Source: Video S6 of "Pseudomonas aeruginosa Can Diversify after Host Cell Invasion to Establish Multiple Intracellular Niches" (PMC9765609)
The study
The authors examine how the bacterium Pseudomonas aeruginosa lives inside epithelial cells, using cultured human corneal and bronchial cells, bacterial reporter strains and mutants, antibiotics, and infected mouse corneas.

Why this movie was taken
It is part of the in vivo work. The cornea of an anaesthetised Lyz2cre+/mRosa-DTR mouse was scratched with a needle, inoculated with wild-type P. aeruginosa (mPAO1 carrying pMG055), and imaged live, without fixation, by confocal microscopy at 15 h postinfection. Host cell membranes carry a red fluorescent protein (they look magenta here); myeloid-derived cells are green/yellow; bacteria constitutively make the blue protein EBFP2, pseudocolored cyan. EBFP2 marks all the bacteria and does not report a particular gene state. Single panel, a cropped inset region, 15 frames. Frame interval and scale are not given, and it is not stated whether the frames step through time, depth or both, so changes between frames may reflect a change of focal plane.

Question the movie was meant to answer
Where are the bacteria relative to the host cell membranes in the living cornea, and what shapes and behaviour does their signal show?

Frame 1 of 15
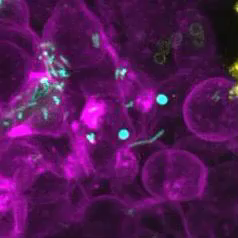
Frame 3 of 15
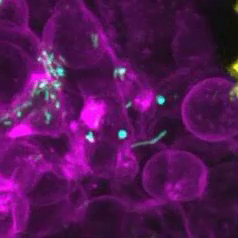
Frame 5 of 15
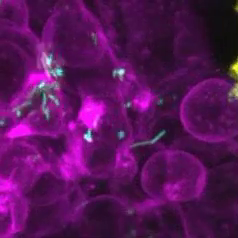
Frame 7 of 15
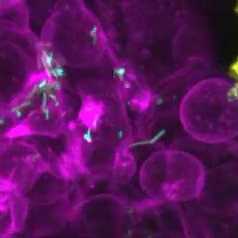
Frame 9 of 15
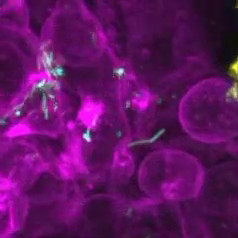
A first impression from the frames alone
The long thread neither grows, divides, straightens nor moves for the whole recording. Seen: the thread keeps about the same length, the same sharp bend and the same position from first to last frame. Established knowledge: a filament whose division is blocked normally keeps elongating while it is metabolically active, and a growing chain would add cells. Inference: over roughly 1 h 26 min (clock from the companion recording) an actively growing filament should have lengthened visibly. It may therefore be growth-arrested, tolerant, dead but still fluorescent, or a chain of resting cells. The kink suggests a hinge between two units, or a filament bent round an obstacle. The notes discuss filament versus chain but do not use the missing growth.

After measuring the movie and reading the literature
Bent bacterial thread stays put, lengthens only slightly
In a live infected mouse cornea, the one long bent bacterial thread in view kept its place and its bend for about 86 minutes without splitting, but its measured length crept up by about 12 to 15 percent, so fast growth is ruled out while complete growth arrest is not shown.

The claim rests on 1 of 1 bent thread in one recording. The tests that would settle it, 3D length from raw stacks, a septum or viability marker and a growing neighbour as control, could not be run.

The time axis is settled by Video S4, whose clock runs to 1 h 25 min 48 s in steps near 6 min and whose field contains the S6 crop. The recording is a time-lapse projection that gradually loses its deep side. The thread remains visible throughout.

Much of the first reader's description holds. Both tips stay within about 0.9 um of where they began, less than nearby membranes shift; the bend persists and nothing visibly separates.

The central claim, no growth, does not hold as stated. A polyline fit gives 6.75 um at the start and 7.75 um at the end, and half-maximum endpoints rise 12%. A constant-length thread painted on the same frames comes back flat or slightly shorter, and the tissue does not expand where it can be registered. The S4 rendering shows a similar, noisier rise from the same data.

Several measurements count against reading this as growth. Splitting the series, frames 1-11 give only 4.5 to 7.3%, while frames 12-15, where the picture changes most, give 5.7 to 9.1% in about 18 minutes. One fit rises only 1.4% over frames 4-11. The limb that lengthens switches at frame 12, and early fits are unstable. A fixed filament tilted by about 30 degrees that flattened would also fit.

Seen: a persistent, bent, non-separating thread that does not double in 86 minutes. Untested: whether it grows slowly (nominally 7-8 h per doubling) or not at all, whether it is one cell or several, alive or dead. The limbs differ in brightness and colour, which leaves a multi-part object or even a fibre open. Tolerance has no test. No other bacterium gave a usable growth control, so I cannot say this thread differs from its neighbours.

The paper prints the thread in Fig. 9 and Videos S4 and S6 without remark. Figs. S1 and S2 do not show the cornea. Keyword reading found no filament or growth measurement in vivo, though stationary bacteria in vacuoles are described. Elongated P. aeruginosa is known from anaerobic culture and filaments from urinary infection. Searches found no tracked P. aeruginosa thread in a living cornea, within open papers only.

What is left as new is a measured record of one thread: a small case of a known shape.

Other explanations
Likelihoods are judgements; the first two are the 45% 'constant true length' share.
1. Constant-length filament flattening as tissue deforms (about 25%). FOR: nearby membranes shift about 1.1 um; an initial tilt near 30 deg would give 34.9/40.1. AGAINST: needs nearly 4 um of initial height difference. Untestable: S4 side-view slabs do not include the thread.
2. Compression, display scaling or projection change moving the apparent ends (about 20%). FOR: late steps dominate, limb switch. AGAINST: synthetic control flat to falling, though it cannot mimic a codec change to the thread itself.
3. Two or more separate rods abutting or overlapping, not one unit (about 15%). FOR: sharp kink, and limbs differ in brightness and colour: background-subtracted RGB in frame 11 is 26/59/33 left and 48/103/74 right. AGAINST: no gap visible and they keep together for 15 of 15 frames.
4. Dead but fluorescent cell (about 5%). EBFP2 does not report viability; a dead cell should not lengthen.
5. Non-bacterial fibre (about 5%). FOR: left limb is whiter, and the thread is narrower than the neighbouring vertical rod pair, 3.5-4.0 versus 4.75 px. AGAINST: right limb has the same green>blue>red order as that pair.
6. Drug tolerance: no antibiotic or viability test on this thread; no evidence either way.

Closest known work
PMC9765609 (opened): nearest, the source. Same thread printed in Fig. 9 and Videos S4/S6; stationary and slow-dividing bacteria are discussed for vacuoles only. New here: only the length, angle and position record of one thread.
PMC6703432 (opened, passages): intracellular PAO1 twitches and divides in cultured cells, and twitching mutants stay put yet divide; no long thread followed in a live cornea in the passages read.
PMC3022656 (opened, passages): PAO1 elongates in anaerobic respiration through defective division; same shape class, in vitro.
PMC9714745 (opened, passages): review of bacterial filaments in urinary infection, mainly E. coli; different organ and species.
PMC12339937 (opened, passages): intravital imaging of intracellular P. aeruginosa in mouse eyes; no thread growth in the passage returned.
PMC8853526 (opened by keyword): no match for filamentous, elongated, intravital or mouse.
PMC5645315 (abstract only): PAO1 elongates without ribonucleotide reductase activity.

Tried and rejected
Rejected: the movie as a depth stack (S4 clock). Rejected for frames 1-11: field magnification as the cause. Rejected: fit bias from the changing background. Inconclusive: other rods as growth controls; the vertical pair went 19.6 to 20.5 px over frames 11-15 only, the small S5 rod gave erratic lengths of 1.2 to 4.5 px, and the right-hand rod fit failed. So 0 of 3 attempted objects gave a usable full-length growth control. Thread depth could not be read from the side panels, whose slabs lie elsewhere.

